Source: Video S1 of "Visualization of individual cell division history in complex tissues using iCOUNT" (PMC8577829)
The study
The authors build a genetic reporter intended to record how many times a single cell has divided, and test it in cultured mouse and human cells, mouse tissues and human brain organoids. The endogenous histone H3.1 carries a red tag (mCherry) followed by a green tag (GFP). Cre recombinase removes the red tag from the gene, so that histone made afterwards should carry GFP, while histone made earlier keeps mCherry.

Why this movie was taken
It is part of the first test of the reporter, in living mouse embryonic stem cells (line E14TG2a) carrying the H3.1 reporter. The cells were transfected with a Cre-expressing plasmid; only cells that receive Cre can recombine. Red is H3.1-mCherry and green is H3.1-GFP, so the signal marks nuclei. Confocal imaging began 6 h after transfection, with one image every 20 min for 64 h. It is one large field stitched from adjoining tiles, so tile edges may be visible. Scale bar 100 µm.

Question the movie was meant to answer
How do the red and green histone signals in individual cells behave over time and through cell divisions after Cre is introduced?

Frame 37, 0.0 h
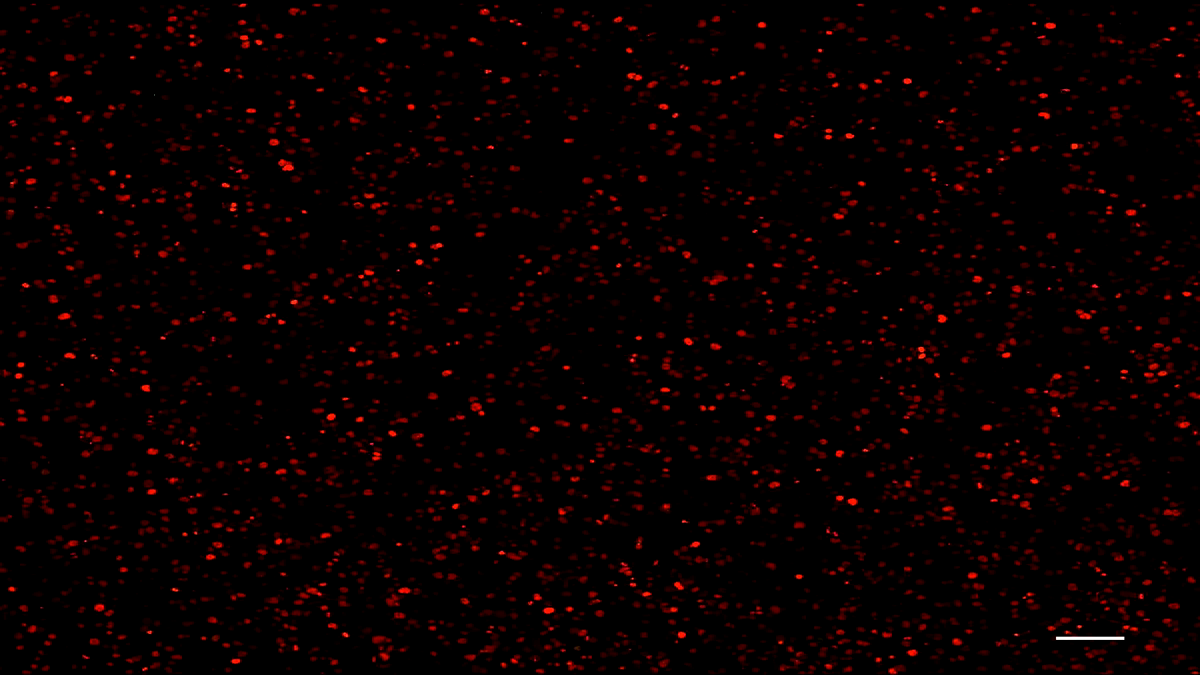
These mouse embryonic stem cells carry a tag on their own histone H3.1, so the reporter labels chromatin and outlines each nucleus. In other work, H3.1 is made mainly in S phase and loaded onto newly copied DNA by the chaperone CAF-1, while parental histones are recycled onto both daughter strands. Cre, where it arrives, should cut mCherry out of the gene, so that the cell's next H3.1 carries GFP. The old H3.1-mCherry would then no longer be replenished and should roughly halve at each division, provided it is otherwise stable. The movie tests whether mCherry behaves that way, and cells that escape Cre serve as built-in controls because they should keep renewing it.

At 6 h after transfection, the population is still in its starting state: nuclei across the field carry H3.1-mCherry, and no clear H3.1-GFP is visible. Any cells that took up plasmid probably still need to make Cre, recombine, and synthesise and mature enough GFP-tagged histone. The cells lie scattered or in small groups, not yet in large colonies. Nuclear mCherry varies widely, more than the twofold change in DNA content would predict; focal depth and chromatin compaction probably contribute. The smallest, most intense bodies could be mitotic or dying cells, which one frame cannot separate.

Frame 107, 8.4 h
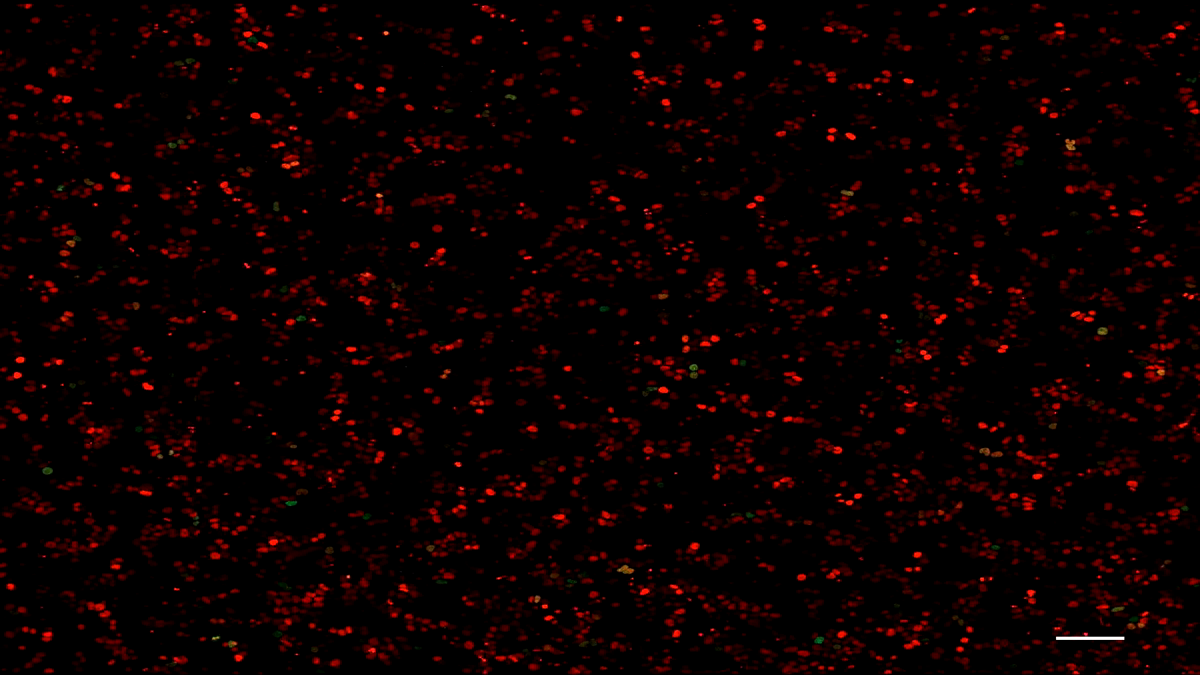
A minority of cells have now recombined the H3.1 gene and are loading H3.1-GFP into their chromatin. GFP nuclei begin to appear about 3 h into imaging, roughly 9 h after transfection; about 20 are detectable by 4 h and over 100 by 8.4 h, around 5% of visible nuclei. This gradual rise fits new histone accumulating on chromatin. The staggered onset probably reflects both when each cell made enough Cre and when it next entered S phase, the main period of H3.1 synthesis.

Some of these nuclei carry both tags, as expected if old H3.1-mCherry persists beside new H3.1-GFP, and one such mixed cell at left condenses and splits into two mixed daughters between about 7.9 and 8.4 h. Others show GFP with little mCherry. Those that can be followed back mostly had dimmer mCherry than the average nucleus before GFP appeared, so a dim start explains much of this, though many were too dim to follow and faster histone loss is not excluded.

Most cells remain mCherry-only without general fading, as expected for cells that have not recombined. Their nuclei are only about 5% more numerous than at the start, so net growth is still slow, but they have drawn into tighter groups that look like young colonies.

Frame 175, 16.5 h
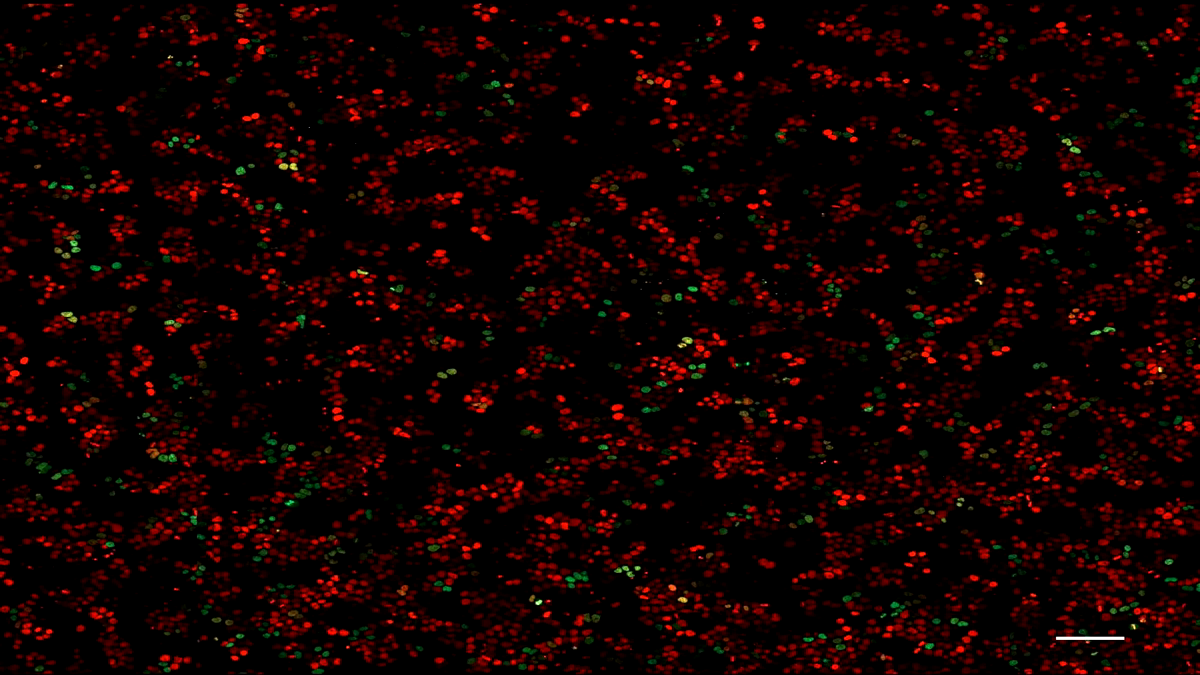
Recombined cells are now dividing and passing both generations of histone to their daughters. Near the lower centre, a neighbouring pair that carried both tags at 8.4 h gained GFP for several hours. Both nuclei condensed into metaphase-like plates around 13.3 h, separated at about 13.7 h, and gave four nuclei by 14.0 h. The four together hold nearly the same summed mCherry as the two did before (about 97%), so each daughter has roughly half, while their summed GFP rises by about 40%. This is what sharing of old H3.1 without renewal predicts, and parental H3.1 is known to split almost equally between daughters of mouse stem cells [PMC9076889]. The sums come from one optical plane, so they are approximate.

A second pair, near the centre, shifted from mostly mCherry toward GFP, and by 16.5 h one of its two nuclei has condensed while the other is still in interphase. That shift came before division, so it mainly reflects new GFP-histone loading, probably in S phase. The changing balance alone cannot count divisions; mCherry must be measured separately.

Many more cells have switched on GFP, often as small neighbouring groups, through both new onset and division. Unrecombined cells have also multiplied into denser colonies while keeping their mCherry, consistent with continued synthesis offsetting dilution and arguing against general bleaching.

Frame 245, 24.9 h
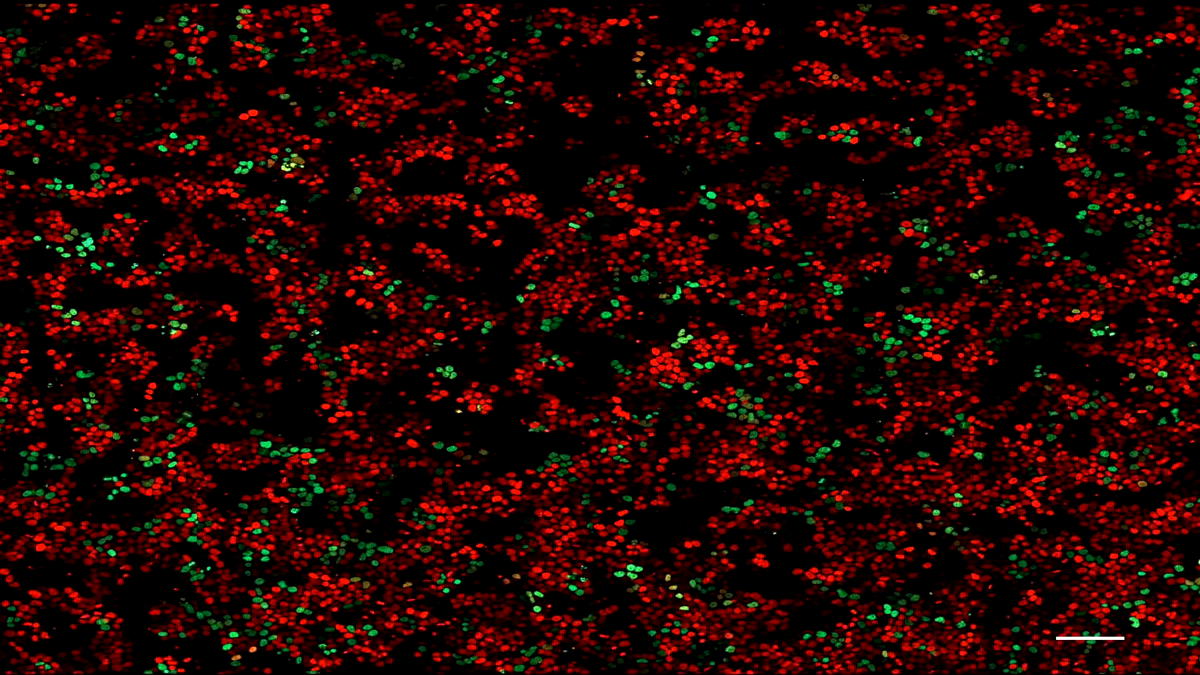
Recombined cells are now growing into small clones whose chromatin is increasingly dominated by H3.1-GFP, while each clone keeps the old mCherry it started with. In the central pair, the nucleus that was condensed at 16.5 h has two daughters by about 17 h; its partner divides later, near 19.4 h, giving four. A mixed pair to its left condenses one nucleus around 18 h and also forms four by about 20.9 h. Across these divisions the summed mCherry of each clone hardly changes (about 95–100% of before), whereas its GFP rises about 1.7-fold. The old histone is therefore shared out without renewal or obvious loss. The lower-centre foursome roughly doubles its GFP between 16.5 and 24.9 h without another division, as expected if a new S phase adds GFP-histone.

One mixed pair at upper left behaves differently. One nucleus condenses near 20 h but reappears as a single lobed nucleus, and its partner condenses and fragments near 24.9 h. These look like failed divisions, in which mCherry would not be shared.

Unrecombined colonies become denser and their mCherry looks brighter overall. Continued synthesis explains why they do not fade, but a field-wide rise may also reflect colonies thickening into focus, so dilution is best judged against these neighbours.

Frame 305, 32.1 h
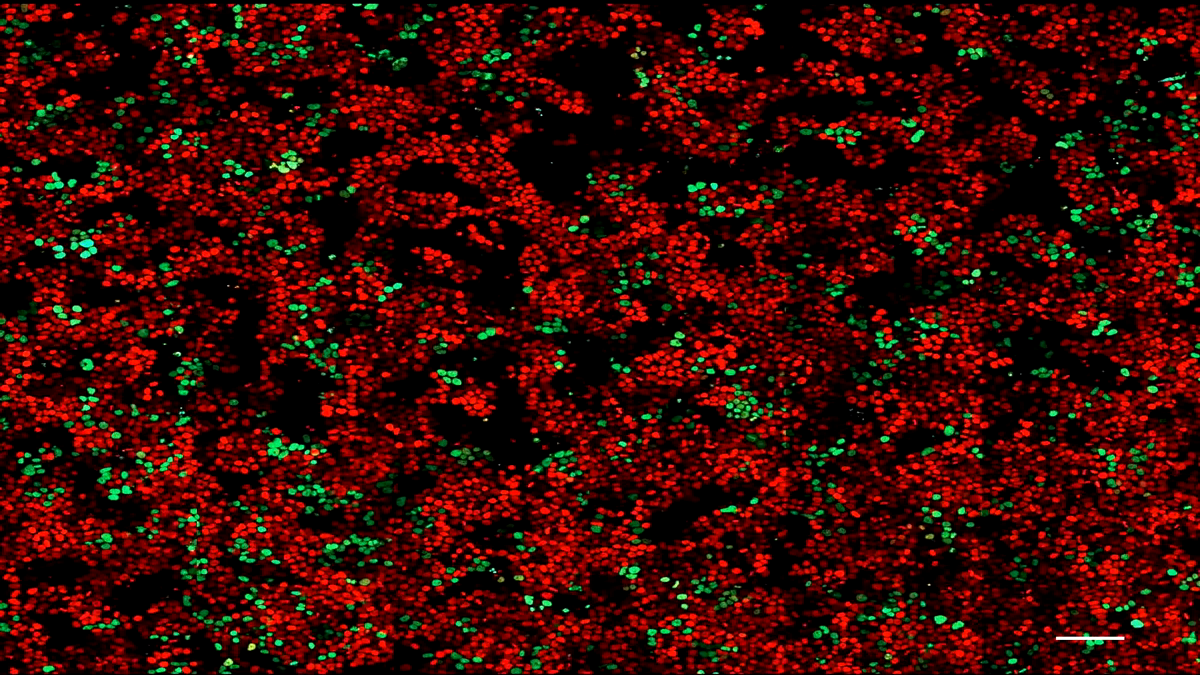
Recombined clones keep dividing and replacing their old histone, so a smaller share of GFP nuclei now shows both tags clearly. Right of centre, a cluster of about twelve nuclei at 24.9 h, some mixed and some already GFP-dominated, grows to nearly twenty by 32.1 h, with condensed plates and newly separated pairs caught along the way. Its mCherry-to-GFP ratio falls from about 0.5 to 0.4. Focus or a general brightening could raise both tags, but would not readily shift their balance, so this probably reflects GFP-histone loading, with the remaining mCherry spread over more nuclei.

The mixed upper-left group also moves toward GFP yet keeps visible mCherry. Its two brightest nuclei condensed earlier but now persist as two large, lobed nuclei rather than four, so they have probably failed to divide and have kept their old histone undivided. Clones therefore differ in starting mCherry, time of recombination and success of division. Nuclei that look GFP-only may still hold mCherry below detection.

The number of clearly mixed nuclei no longer rises, which hints that few cells are newly recombining, perhaps because transient Cre is declining; growth of existing clones would then supply most new GFP cells.

Unrecombined colonies expand and merge across former gaps without losing mCherry. Since they too are multiplying, proliferation alone does not erase the tag while its gene remains intact.

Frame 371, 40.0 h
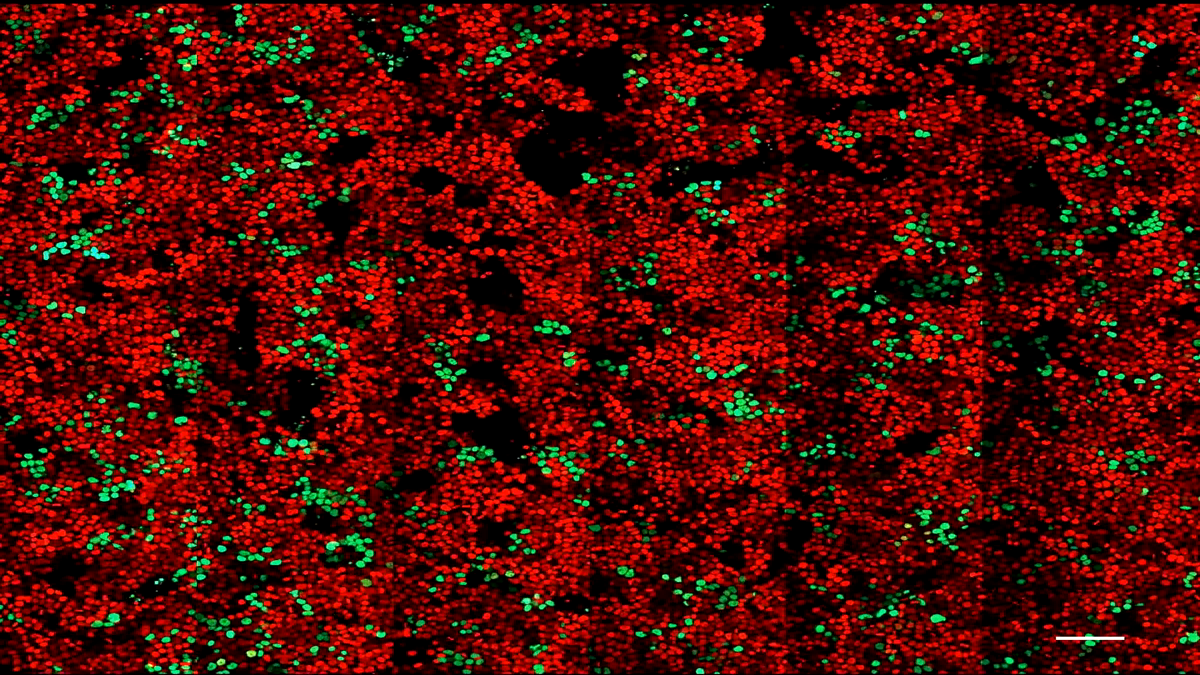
Recombined cells persist as coherent clones dominated by H3.1-GFP inside a culture that is nearly confluent, but as a population their visible number is levelling off. GFP nuclei increase by only about 6% over this interval and peak near 39 h, while visible mCherry nuclei increase by nearly a fifth. Individual clones still proliferate: a compact clone left of centre stays at four nuclei until about 33 h, then passes through mitosis and reaches eight by 36 h. Crowding, loss from the focal plane and cell death could all hide growth elsewhere.

The mixed upper-left group loses about a third of its average mCherry by 40.0 h and now looks GFP-dominated, although one of its large lobed nuclei also disappears, so dilution is not the only cause. The cluster right of centre becomes more uniformly GFP. In both, neighbouring unrecombined nuclei stay strongly mCherry-positive, so lack of renewal plus new GFP-histone loading remains the best reading.

Clearly mixed nuclei remain a small minority, and some are probably overlaps with crowded neighbours. Once mCherry nears detection, this display can no longer distinguish further divisions.

Unrecombined cells close most former gaps and keep their mCherry. It is dimmer in some tiles, especially to the right, so clones are best compared with neighbours in the same tile.

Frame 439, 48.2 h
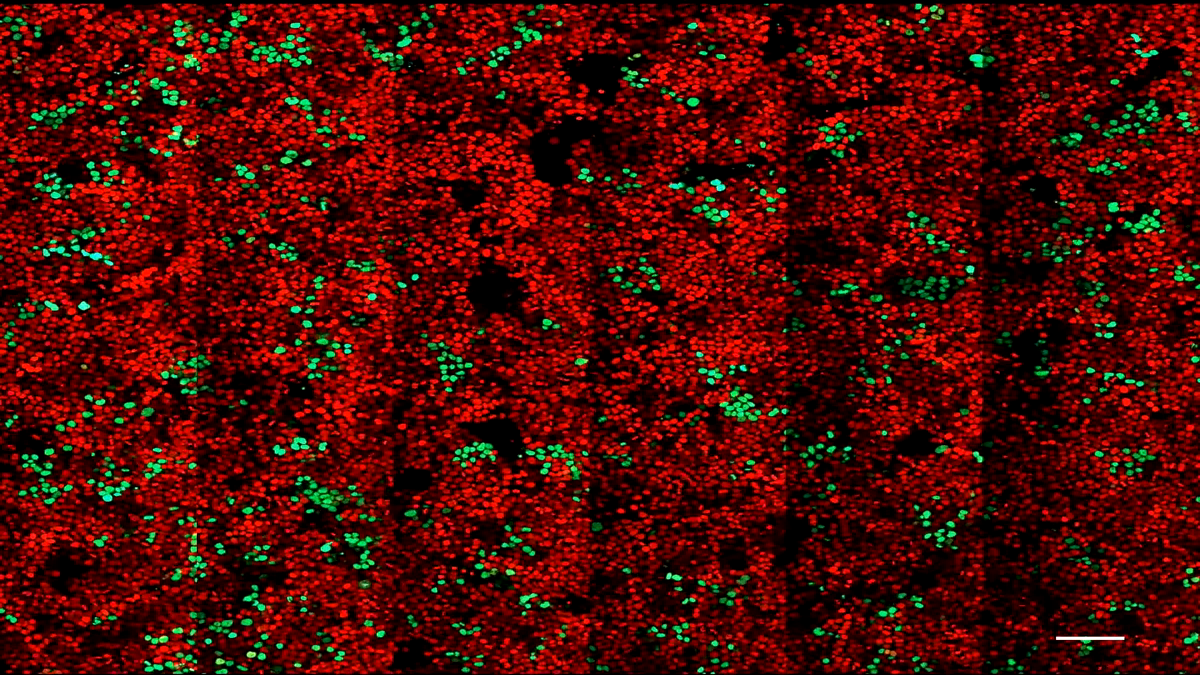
The culture is now crowding into a continuous sheet, and the two populations keep their identities: recombined clones stay GFP-dominated while their unrecombined neighbours still carry mCherry. Unrecombined cells fill about half of the remaining uncovered area, including gaps at left that close gradually, and their visible nuclei rise by about a tenth. They have probably kept proliferating while becoming compressed or layered.

Recombined clones now have diverging fates. Visible GFP nuclei fall by about a tenth overall, yet the compact clone left of centre grows from about nine nuclei to thirteen, with condensed plates near 46 h, so some recombined cells are still cycling. By contrast, a chain of about seven nuclei near the centre shrinks to three: members at one end condense near 41–42 h, then break up and fade within about 3 h instead of forming stable daughters, which looks more like failed division or death than simple drift out of focus. Loss of GFP-histone from living chromatin is less likely, since neighbouring clones keep theirs. Visible clone size is therefore a balance of division, death and focus, and no longer measures division reliably.

A few mixed nuclei remain, probably slow diluters or late recombinants, although overlap between crowded nuclei or at tile seams could mimic them. With mCherry already near detection in most clones, this interval adds little about dilution per division.

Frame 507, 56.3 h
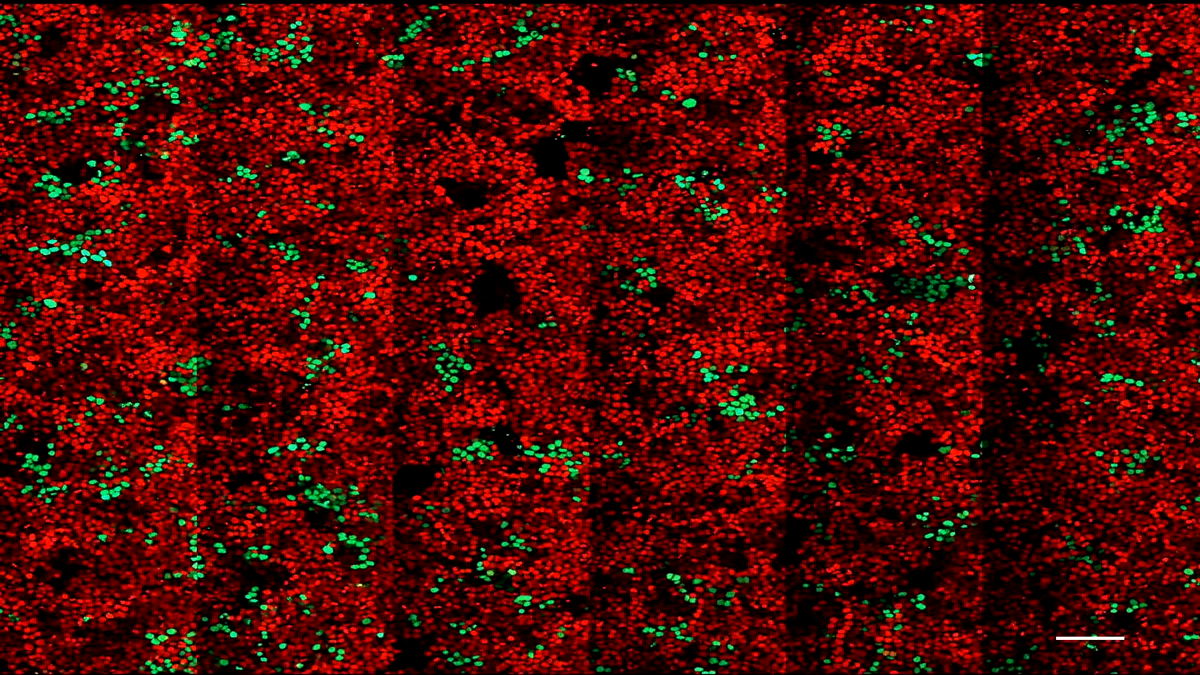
Some recombined cells are still dividing although the recombined population as a whole keeps shrinking slightly in a crowded sheet. In a small clone above and right of centre, about six intense GFP nuclei become about eleven smaller ones between 52 and 56.3 h. Several pass one after another through thin plates and separating pairs, each within about an hour or two, and the resulting bodies stay compact only briefly before reforming as small nuclei. That sequence is mitosis. It is nearly synchronous, probably because these cells share a recent ancestor, and it shows that crowding has not stopped the cycle here.

The compact clone left of centre holds thirteen or fourteen GFP nuclei, and the larger group right of centre also stays together without regaining mCherry. This persistence fits a heritable gene change, with continued H3.1-GFP supply in cells still cycling. Other GFP nuclei become fewer or dimmer, so the visible total falls by about 5%, probably through death or movement out of the focal plane. A GFP body in a gap near the left-of-centre clones does break into several tiny pieces that fade rather than reform, as a dying cell would.

Unrecombined cells keep their mCherry and close part of the hooked upper gap and most of a lower central one. A small new gap opens near the centre around 51–52 h and persists, so cells are also shifting, retracting or dying. Crowding and nutrient depletion may contribute.

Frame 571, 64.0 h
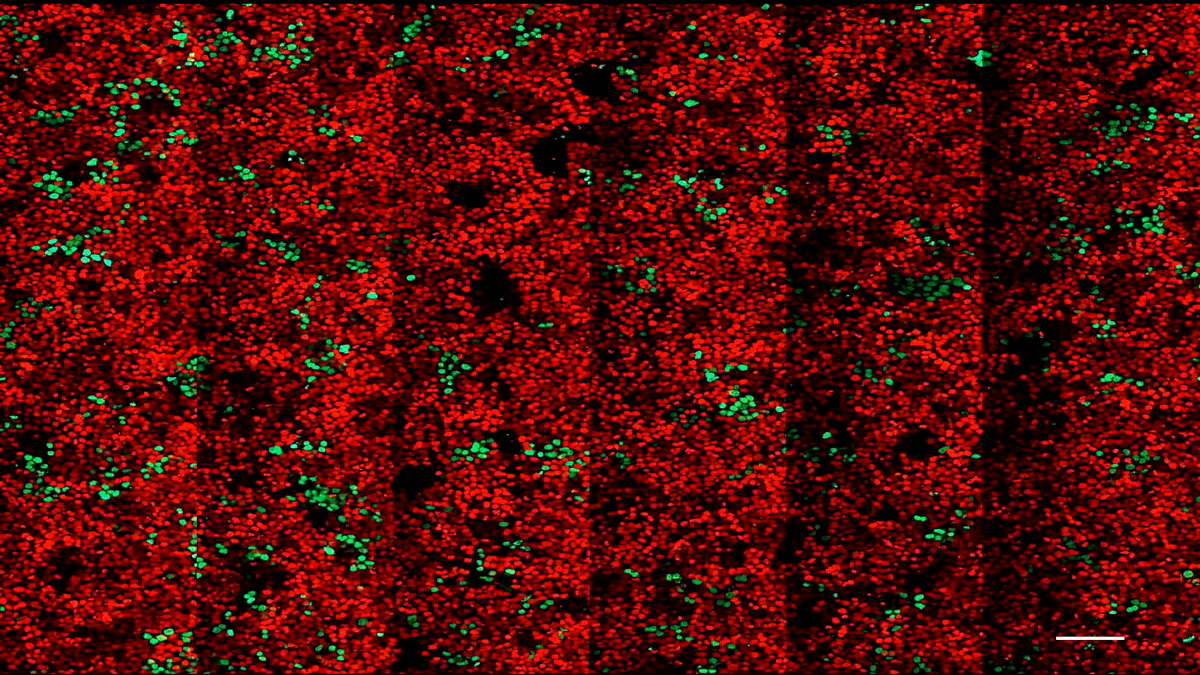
The culture has reached a crowded plateau in which both populations keep their histone identity, but recombined cells contribute less and less visible signal. The compact clone left of centre holds about twelve nuclei, slightly fewer than before, and the larger one right of centre stays together. Neither regains mCherry, while unrecombined neighbours retain theirs, as expected from a permanent gene edit.

Many GFP nuclei dim or become fewer, notably at upper right: the visible number falls by about 5% and their typical brightness by about 15%. Over the same hours mCherry brightens by roughly 6–8% in every part of the sheet. A thicker sheet or a focal shift would not easily lower one tag and raise the other, so GFP bleaching, loss of recombined cells or slower H3.1-GFP supply are better candidates; the movie does not separate them.

Division and death still occur side by side. Just above the centre, an intense GFP nucleus condenses near 58.2 h and separates by about 59 h into two bodies that then expand, so it divided. Its neighbour condenses near 61.5 h and remains a dense rod to the end, too long for an ordinary mitosis. In the central clone one nucleus passes through a plate near 60 h, while another breaks up and fades between about 61.5 and 63 h, probably dying. A small gap beside this clone largely closes by about 62 h.

Overall, the movie supports a stable switch from mCherry to GFP histone after Cre. Dilution of mCherry can be judged only in clones followed through the earlier, sparser hours.

